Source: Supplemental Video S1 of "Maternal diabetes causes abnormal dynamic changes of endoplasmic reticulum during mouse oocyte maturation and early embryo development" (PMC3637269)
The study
The authors make female ICR mice diabetic with a single streptozotocin injection, collect oocytes and early embryos, and use live confocal imaging to compare the distribution of the endoplasmic reticulum (ER) with that in uninjected controls.

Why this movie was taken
It is part of the in vitro maturation experiment. Oocytes collected at the germinal vesicle (GV) stage were placed in KSOM/AA medium with dyes and filmed live on a spinning disk confocal microscope. Green is ER Tracker Green (ER), blue is Hoechst 33342 (chromosomes), and grey is the transmitted-light image, all overlaid in one panel showing several oocytes. The main text cites this file for oocytes from diabetic mice; its own caption does not state the group and the captions of the sister videos are inconsistent, so the group is not fully certain. The printed clock (h:min:s) runs from 0 to about 10 h 11 min over 33 frames, about 19 min apart on average, although the caption says every 30 min. No scale bar.

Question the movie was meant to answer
How are the ER and chromosomes arranged in these oocytes during culture, and does either change over time?

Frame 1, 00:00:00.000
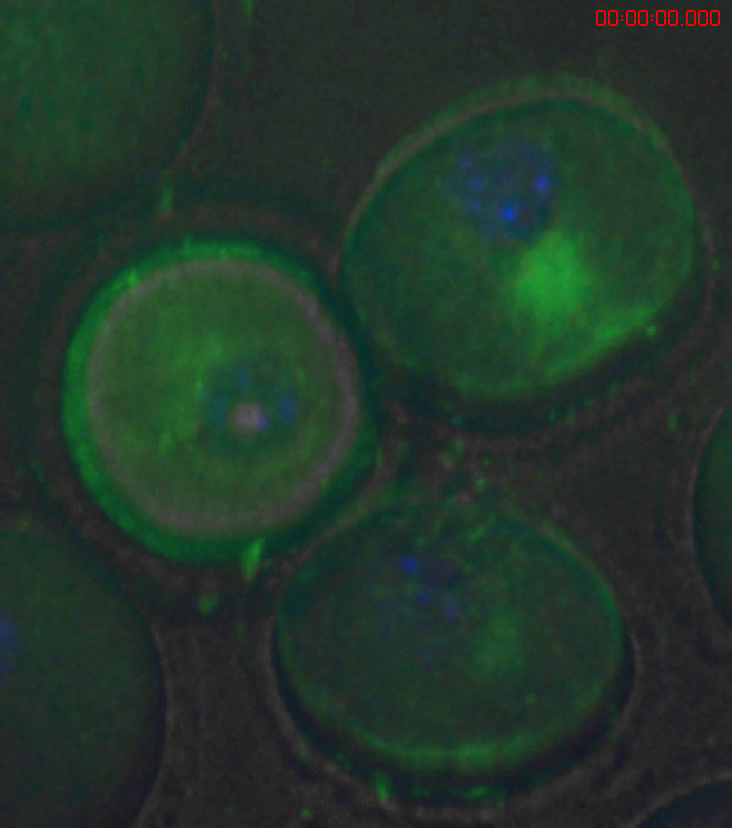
These are fully grown mouse oocytes, each a single large cell holding its chromosomes in a nucleus called the germinal vesicle (GV). High cAMP, sustained by the follicle, normally holds such cells in meiotic prophase. Once an oocyte is released, Cdk1 activation usually breaks down the nuclear envelope within a few hours, then a spindle forms and a polar body is extruded. In normal mouse oocytes, the ER gathers around the forming spindle, carried largely by microtubules and dynein, and later forms cortical clusters that support calcium release at fertilization. The experiment asks whether ER and chromosomes follow this course, probably in oocytes from diabetic mothers.

The three oocytes in full view are still at the GV stage. Hoechst marks separate foci within a rounded nuclear area that largely excludes ER Tracker, probably chromocentres of clustered heterochromatin; one nucleus also shows a refractile body, likely its nucleolus. No condensed chromosome plate or polar body is visible. The ER is already uneven: one oocyte has a dense mass beside its nucleus, with more signal along the nearby cortex, its neighbour below has a fainter patch, and the third is more diffuse. The mass could be clumped ER or normal premeiotic gathering; focal plane and dye loading also affect its brightness.

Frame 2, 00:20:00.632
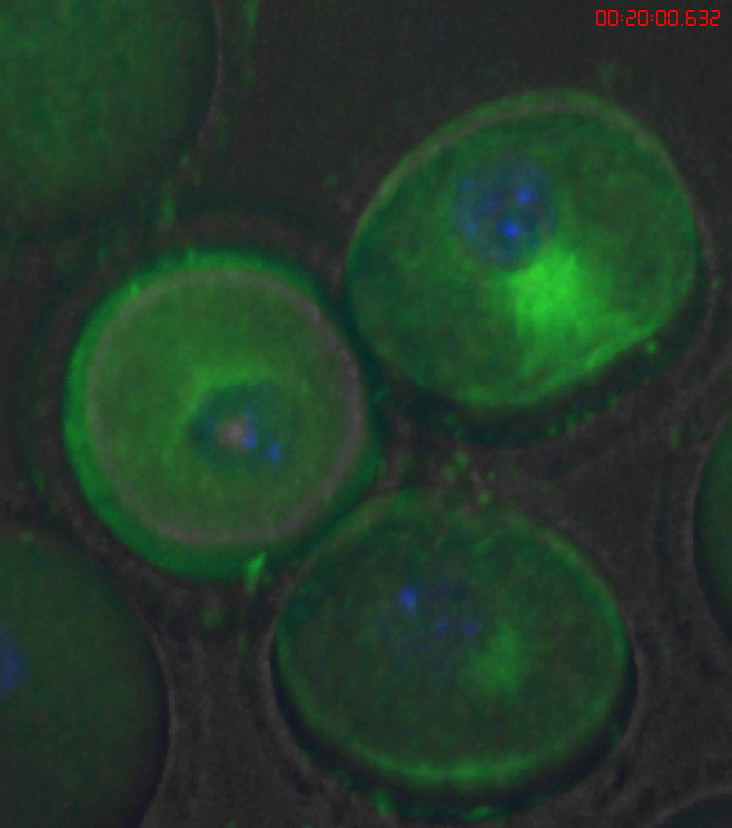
All three oocytes remain in prophase, with the germinal vesicle still excluding ER Tracker and the Hoechst foci still separate, so neither nuclear envelope breakdown nor chromosome condensation into a plate is evident after 20 minutes. The chromocentres have changed relative positions in the optical section, most clearly beside the refractile nucleolus. The nucleus may have turned or its chromatin moved, but a small focal shift could do the same.

The ER keeps its lopsided arrangement. In the most polarized oocyte, the dense mass now abuts the nucleus and joins more visibly with the cortical ER; its neighbour below keeps its one-sided patch. The third oocyte shows a clearer partial rim of ER around its nucleus. Persistence argues against a passing fluctuation, and microtubule-based transport probably helps hold ER near the nucleus. ER Tracker brightened across all three cells, however, so continued dye uptake or better focus could explain the stronger signal without new ER accumulation.

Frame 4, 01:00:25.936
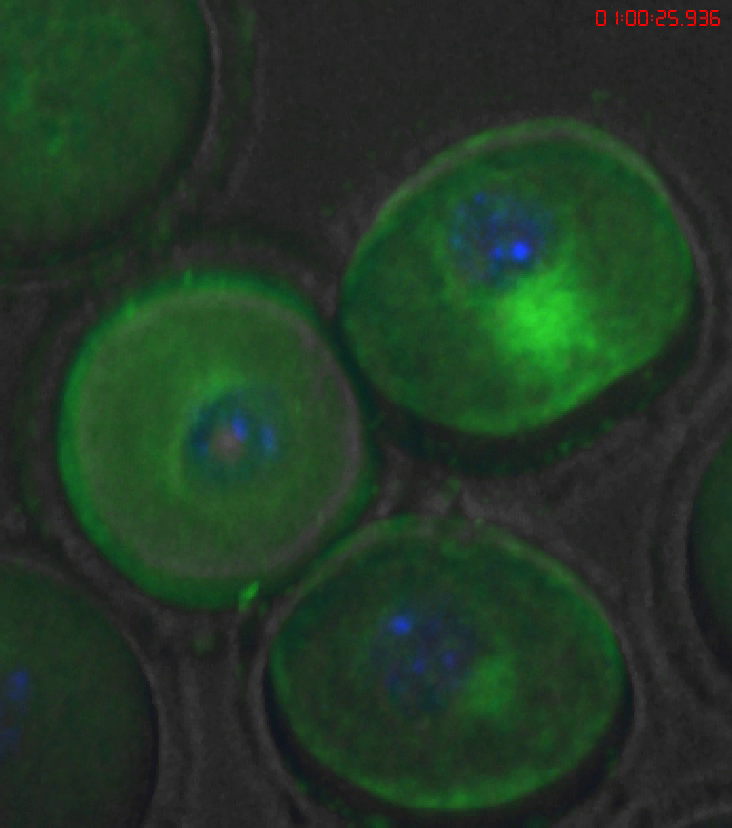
The oocytes are still held in prophase at one hour: ER Tracker remains excluded from each germinal vesicle, the Hoechst foci have not gathered into condensed bivalents, and the refractile nucleolus persists. Nucleoli normally disperse around nuclear envelope breakdown, so its persistence also argues that this oocyte has not resumed meiosis. An hour is within the usual delay, so this is not yet evidence of arrest.

In the most polarized oocyte, the two brightest chromocentres come to lie side by side while the ER mass stays on the same side of the nucleus. The lower oocyte's foci largely keep their arrangement, which makes a focal shift alone less likely. The nucleus or its chromatin is probably turning within a stable cytoplasm. In other work on mouse oocytes, stirring driven mainly by actin and myosin agitates and displaces the nucleus (PMC9424315); that the same forces turn it here is my guess.

The lower oocyte's ER patch now looks more compact against its nucleus, perhaps through microtubule-based gathering, and the third oocyte keeps its partial perinuclear rim. ER asymmetry therefore precedes any visible spindle stage here.

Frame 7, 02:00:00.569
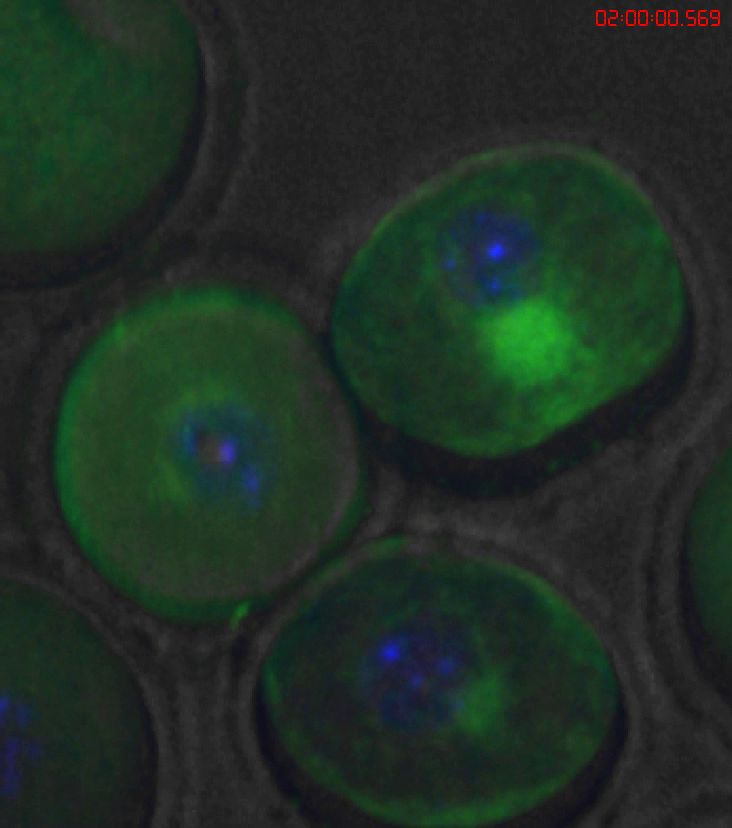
The three central oocytes remain in prophase at two hours, with separate Hoechst foci inside ER-excluding nuclei and the nucleolus still visible in one. A fourth oocyte, cut by the edge of the view beside the third and lower cells, behaves differently. Its chromatin, a few clumps at one hour, resolves between 1 h 40 min and 2 h into several discrete, similarly bright bodies without the diffuse nuclear haze seen in the others. These are probably condensing bivalents, so that cell may be resuming meiosis while its neighbours wait. Arrest of the three cannot be claimed, because the delay since collection is unknown.

In the most polarized oocyte, the ER mass becomes rounder and smoother-edged against the nucleus, though only slightly smaller, and its cortical connection weakens. Dynein may be pulling membrane toward a microtubule-organizing centre there, but microtubules are unlabelled. The surrounding ER signal dims in all three cells, so bleaching or a focal change may exaggerate the contrast. The lower patch persists, while the third oocyte's rim fades to a faint one-sided patch.

The polarized oocyte's brightest chromocentre shifts from beside the ER mass toward the nuclear centre, and the third oocyte's foci shift around its nucleolus. Nuclear turning remains likely, as the ER mass stays put.

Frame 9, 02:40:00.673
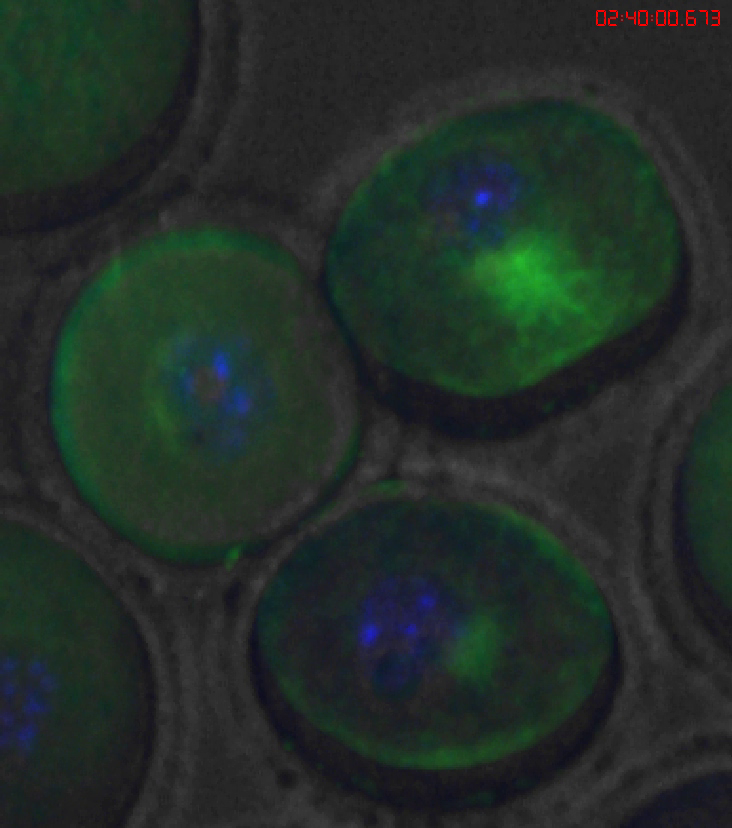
Meiosis probably advances in the oocyte at the edge of the view while its three neighbours stay in prophase. By 2 h 20 min to 2 h 40 min, its Hoechst-stained bodies form a ring of separate, bright spots around an ER-poor centre, as condensed bivalents do early in spindle assembly. Envelope breakdown itself is not resolved, because only part of the cell is visible.

In the most polarized oocyte, strands at the edge of the ER mass become more distinct: short spikes at 2 h 20 min, then longer ones toward the nearby cortex. ER tubules may run along microtubules from an organizing centre beside the nucleus. In other work, such centres decondense and stretch along the envelope before breakdown (PMC4501430), but nothing here labels them. The mass keeps about the same size, weaker spikes were present earlier, and the field was repositioned just before 2 h 40 min, so a new plane may reveal strands that already existed. That nucleus keeps its main chromocentre.

The lower oocyte's nucleus turns. Its brightest chromocentre and a second focus both swing the same way, by roughly 35 to 55 degrees since 2 h, while the ER patch stays in place; a Hoechst-poor round region, probably the nucleolus, appears. The third oocyte retains its nucleolus and a one-sided ER crescent.

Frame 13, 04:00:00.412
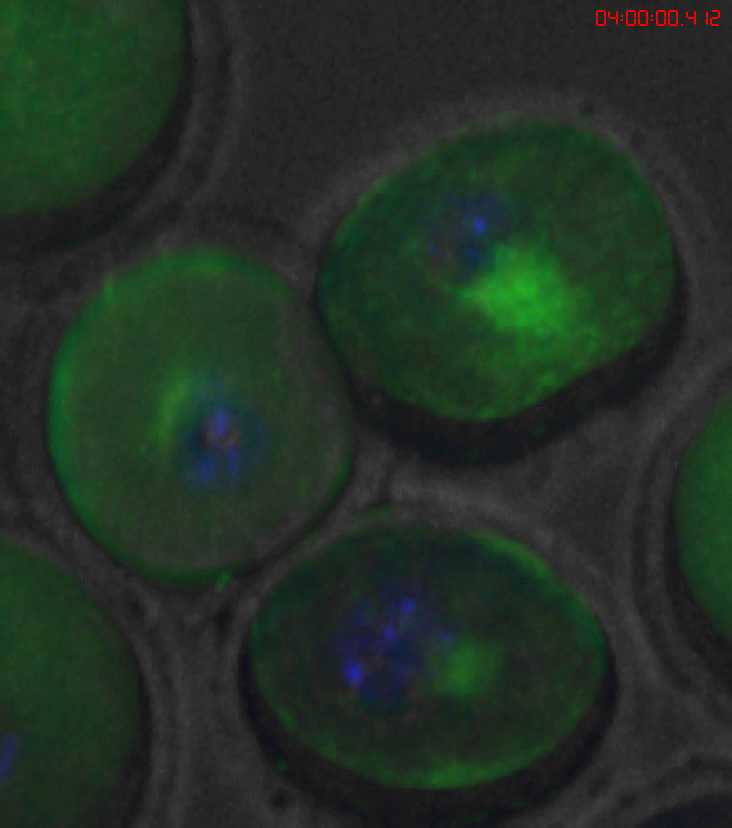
The three central oocytes are still in prophase at four hours, with separate chromocentres in ER-poor nuclei and a nucleolus persisting in the third cell. Most healthy mouse oocytes released from inhibition would have lost the germinal vesicle by now, so a delay or block looks more likely. The neighbour at the edge holds its chromosome ring through 3 h 20 min before sliding out of view. A similar ring in a sister recording gathers later into one compact mass. This neighbour shares the medium and light, so those conditions do not stop every cell; immaturity or unequal release from inhibition could hold the others. Diabetes could contribute too.

The strands at the edge of the most polarized oocyte's ER mass become less distinct by 3 h 40 min, leaving patchy signal toward the nearby cortex, while the mass keeps nearly the same size against a nucleus that still holds its chromocentres. Microtubule turnover could extend and retract ER this way, but a focal change could also hide strands.

The lower oocyte's nucleus keeps turning the same way, more slowly, so its brightest chromocentre has swung about a quarter turn since 2 h while the ER patch stays put. In the third oocyte, the ER crescent becomes more distinct while its nucleus shifts away from the cell centre.

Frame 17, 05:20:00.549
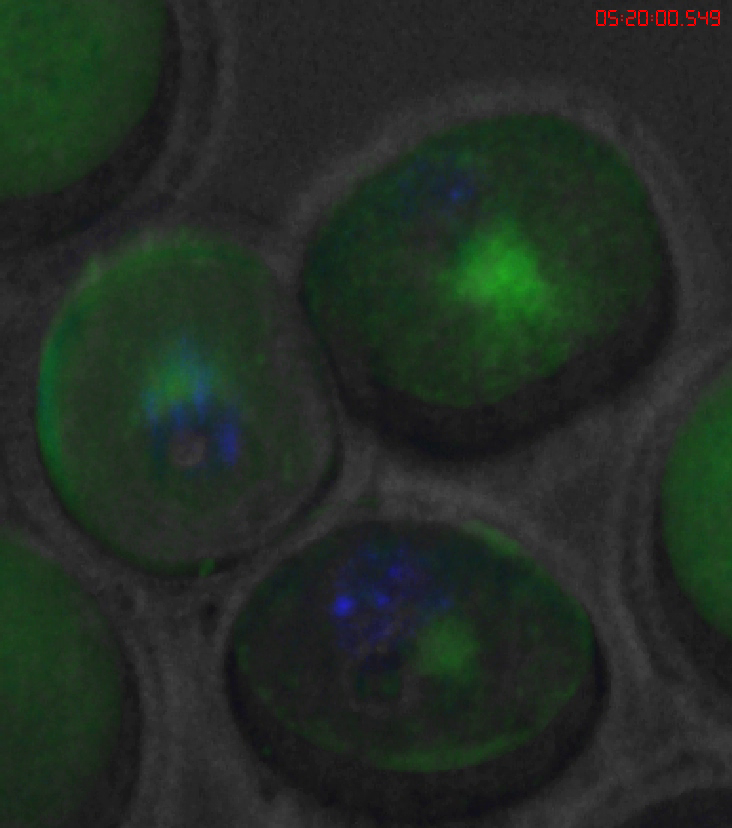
The three oocytes stay in prophase at 5 h 20 min, while ER and nuclei reposition against each other. In the third oocyte, the ER crescent slides around the nucleus and gathers into a more compact patch by 5 h, as in its neighbours, consistent with microtubule-based gathering.

The lower oocyte's nucleus partly reverses its turn. Between 4 h 40 min and 5 h its brightest chromocentre swings back by some 30 degrees toward its earlier position, while the other foci move less and the ER patch stays in place. The nucleus may be rocking, with some tilt through the focal plane, and not turning steadily. Random cytoplasmic stirring would fit such back-and-forth motion better than a directed drive.

At 5 h 20 min the chromatin seems to move off its ER in all three cells, and in the third oocyte it stretches over the ER patch. This is not chromosome condensation or nuclear migration: Hoechst is displaced in the same direction and by nearly the same distance in every cell, close to a fifth of a nuclear diameter, because the sample moved between exposures. The third oocyte's nucleolus stays visible, as expected for an intact germinal vesicle. The most polarized oocyte keeps its ER mass beside the nucleus.

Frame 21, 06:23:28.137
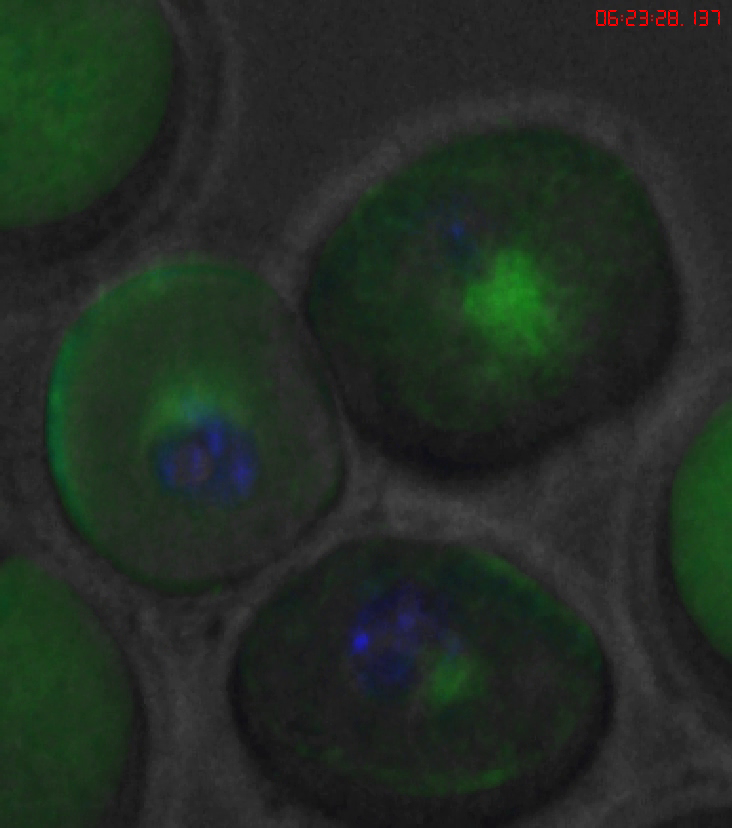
All three oocytes still appear to be in prophase at 6 h 23 min, which strengthens the case for a delay or block, though its cause remains open. From 5 h 40 min, with the exposures aligned again, the third oocyte's chromatin is a rounded territory around a persistent nucleolus, and the lower oocyte's chromatin fills a compact, rounded nucleus beside its ER patch. Neither arrangement suggests condensation or a spindle.

ER stays docked at one side of each nucleus. In the third oocyte, the patch broadens into a cap over the nucleus, so its compaction was not lasting. The lower patch dims, then sharpens; refocusing could contribute. The most polarized oocyte keeps a lobed, short-fringed mass, with one faint chromocentre nearby. Its Hoechst signal has weakened much more than in the other two cells, so its nucleus is probably sliding or turning out of the optical section and not losing DNA. Microtubule-based anchoring could sustain this ER asymmetry without meiotic resumption.

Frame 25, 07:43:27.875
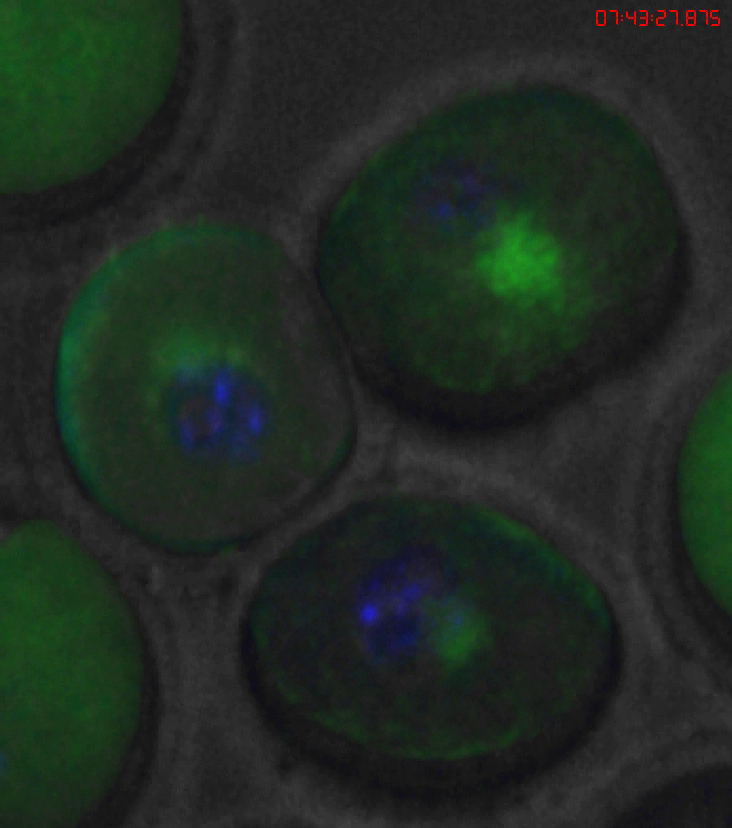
The oocytes remain in prophase at 7 h 43 min, when many healthy mouse oocytes would be well into meiosis I. The most polarized oocyte now gives better evidence for this. Its Hoechst signal resolves, from about 7 h 23 min, from one main focus into several faint foci within a rounded territory beside the ER mass. This looks like a germinal vesicle entering the optical section more fully, through nuclear turning or a focal shift, and not like condensing chromosomes.

The ER mass in that cell keeps a lobed, short-fringed edge while it contracts: its area in this section is now about a third smaller than at one hour. Continued gathering of membrane toward the nucleus would do this, but a changed plane could contribute. In the third oocyte, the ER cap stays over the same side of the nucleus, weakening only slightly as the chromocentres around the nucleolus become sharper, so its anchoring looks stable. The lower oocyte's ER patch and brightest chromocentre keep their relative positions, with no sign of a spindle.

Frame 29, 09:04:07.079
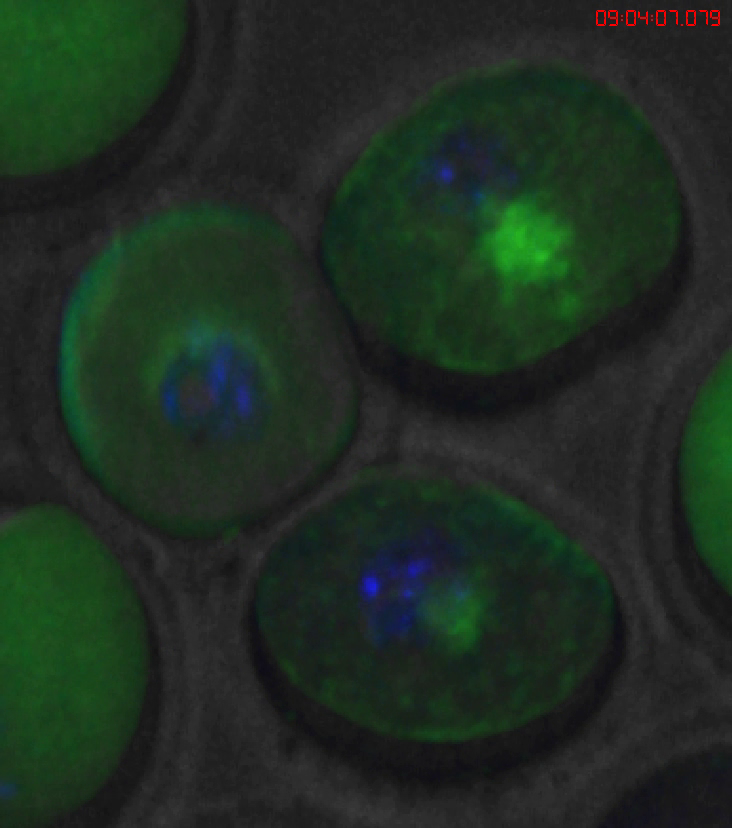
The oocytes stay in prophase past nine hours, with separate chromocentres in rounded nuclei and a nucleolus still visible in the third cell, while their ER keeps remodelling. ER can evidently reorganize here without visible meiotic resumption.

In the third oocyte, the ER cap persists and thins into a clear arc along the same side of the nucleus from 8 h 43 min, so membrane spreads along the envelope without leaving it.

The most polarized oocyte keeps its lobed mass against the nucleus, and from 8 h 43 min small ER patches lie off its cortex-facing side. They may be membrane moving out along microtubules or the ends of strands crossing the focal plane. Its cytoplasmic ER also looks brighter, and the lower oocyte shows more small ER patches around its stable mass. These could be early clusters, but without a spindle they do not show maturation. The ER and Hoechst signals of the polarized oocyte rise together over this interval, so a better plane could also reveal the patches.

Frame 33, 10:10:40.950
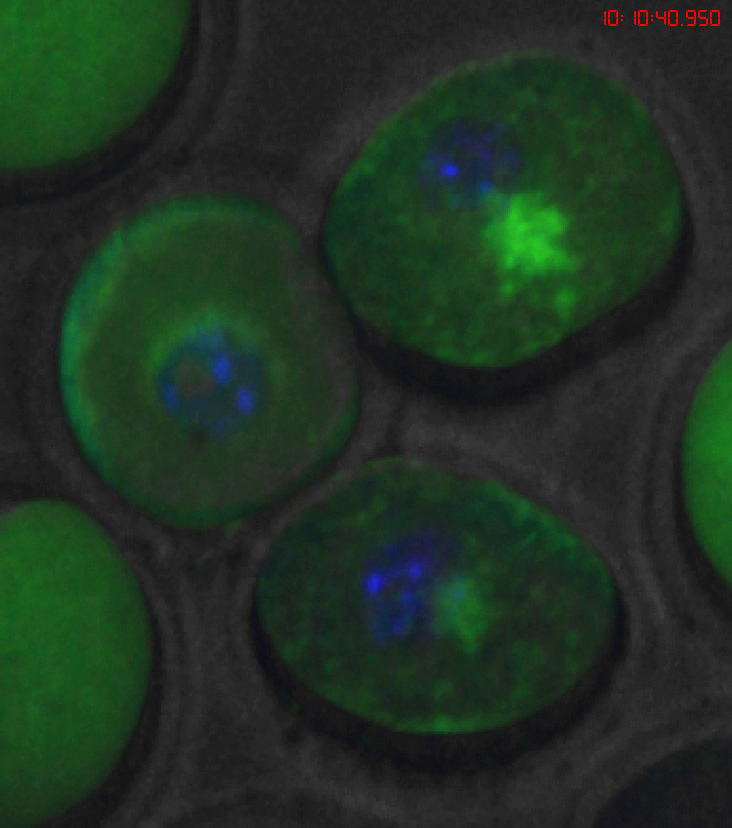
The three oocytes end the recording, at 10 h 11 min, still in prophase: each keeps separate chromocentres in a rounded, ER-poor nucleus, and the third retains its nucleolus. None shows a spindle-like chromosome plate or polar body. The sustained block is clear in these three. The edge neighbour formed a chromosome ring earlier under the same light, and an oocyte in a sister recording with the same dyes extrudes a polar body by about this time, so illumination and medium alone are unlikely to explain it. Immaturity, residual inhibition or maternal diabetes remain possible.

Over the last hour the nuclei barely turn, as the brightest chromocentres hold their places. The third oocyte's elongated foci become rounder, probably through sharper focus or less motion blur.

The most polarized oocyte keeps its lobed ER mass against the nucleus. The mass stays about a third smaller than at one hour although brightness has recovered, which favours real contraction. The small patches on its cortex-facing side persist and become more distinct, a lasting local accumulation more than a brief outflow, although continuous strands could link them out of plane. The lower oocyte's patch and the third's perinuclear cap also persist. Microtubule-based anchoring could thus maintain ER asymmetry without a spindle.

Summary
These mouse oocytes keep their chromosomes inside an intact germinal vesicle, while the ER around it is continually remodelled. Release from the follicle normally lets Cdk1 break down the nuclear envelope, but all three fully visible oocytes stay in prophase from 0 h to 10 h 11 min, with Hoechst-stained foci in rounded, ER-poor nuclei. Their ER is lopsided from the start. The most polarized oocyte holds a dense mass beside the nucleus, with fringing strands that are most distinct from about 2 h 40 min to 3 h 20 min. The mass shrinks to about two-thirds of its one-hour area by 7 h 43 min and stays so; small patches appear toward the cortex from 8 h 43 min. The lower oocyte keeps a smaller patch while its nucleus turns by up to about a quarter turn between 2 and 4 h, then partly back. The third oocyte's perinuclear ER shifts between crescent, cap and rim. Microtubules and dynein probably anchor and reshape this ER, but neither is labelled. A fourth oocyte, cut by the edge of the view, instead shows a ring of probable condensed bivalents from about 2 h to 3 h 20 min.

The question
The ER concentrates on one side of the nucleus, as a dense mass, a smaller patch or a crescent in the three oocytes. The frames at 0, 2, 4 and 10 h 11 min show this bias persisting while its outline changes. Their chromosomes remain as foci in a germinal vesicle, with some rearrangement but no condensed plate, spindle-like arrangement or polar body. The movie answers the descriptive question fairly clearly for three cells in single optical sections. Fine ER changes are only partly resolved, because focus and brightness vary, and the chromatin's apparent jump at 5 h 20 min is sample motion between exposures. In the sister recordings, also labelled diabetic, chromosomes form a ring and then gather, and one oocyte extrudes a polar body by about 11 h, so the block is not shared by all oocytes under these imaging conditions. The movie cannot show whether diabetes causes the ER pattern or the block, since the group is uncertain and no clear control is shown.

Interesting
1. The Hoechst foci are scattered in a diffuse haze, without a clear complete ring around the nucleolus. In other work, oocytes with this non-surrounded chromatin break down the germinal vesicle less often (PMC8082495), so immaturity could explain the block. Confidence is low to moderate from one plane. Z-stacks at collection, with maturation scored afterwards, would test it.

2. The dense ER mass contracts and the lower nucleus turns beside its ER patch while prophase persists, so a microtubule-organizing centre may hold ER without meiotic resumption. I am fairly confident of the turning, moderately of the contraction, and less so of the mechanism. Live tubulin and pericentrin labels, nocodazole and dynein inhibition, with matched z-stacks, would test it.

3. The neighbour with the chromosome ring has nearly uniform ER Tracker signal outside the ring, unlike the clumped ER of the blocked cells, so clumping may go with failure to resume meiosis. Its centre is ER-poor too, so ER exclusion alone does not prove an intact germinal vesicle; the diffuse chromatin haze and the persistent nucleolus in the third cell carry that argument. Confidence is moderate for the ring and low for the link to ER, since the cell is only partly visible and leaves the plane. Whole-cell stacks of many oocytes with an envelope marker and a genetic ER marker would test it.

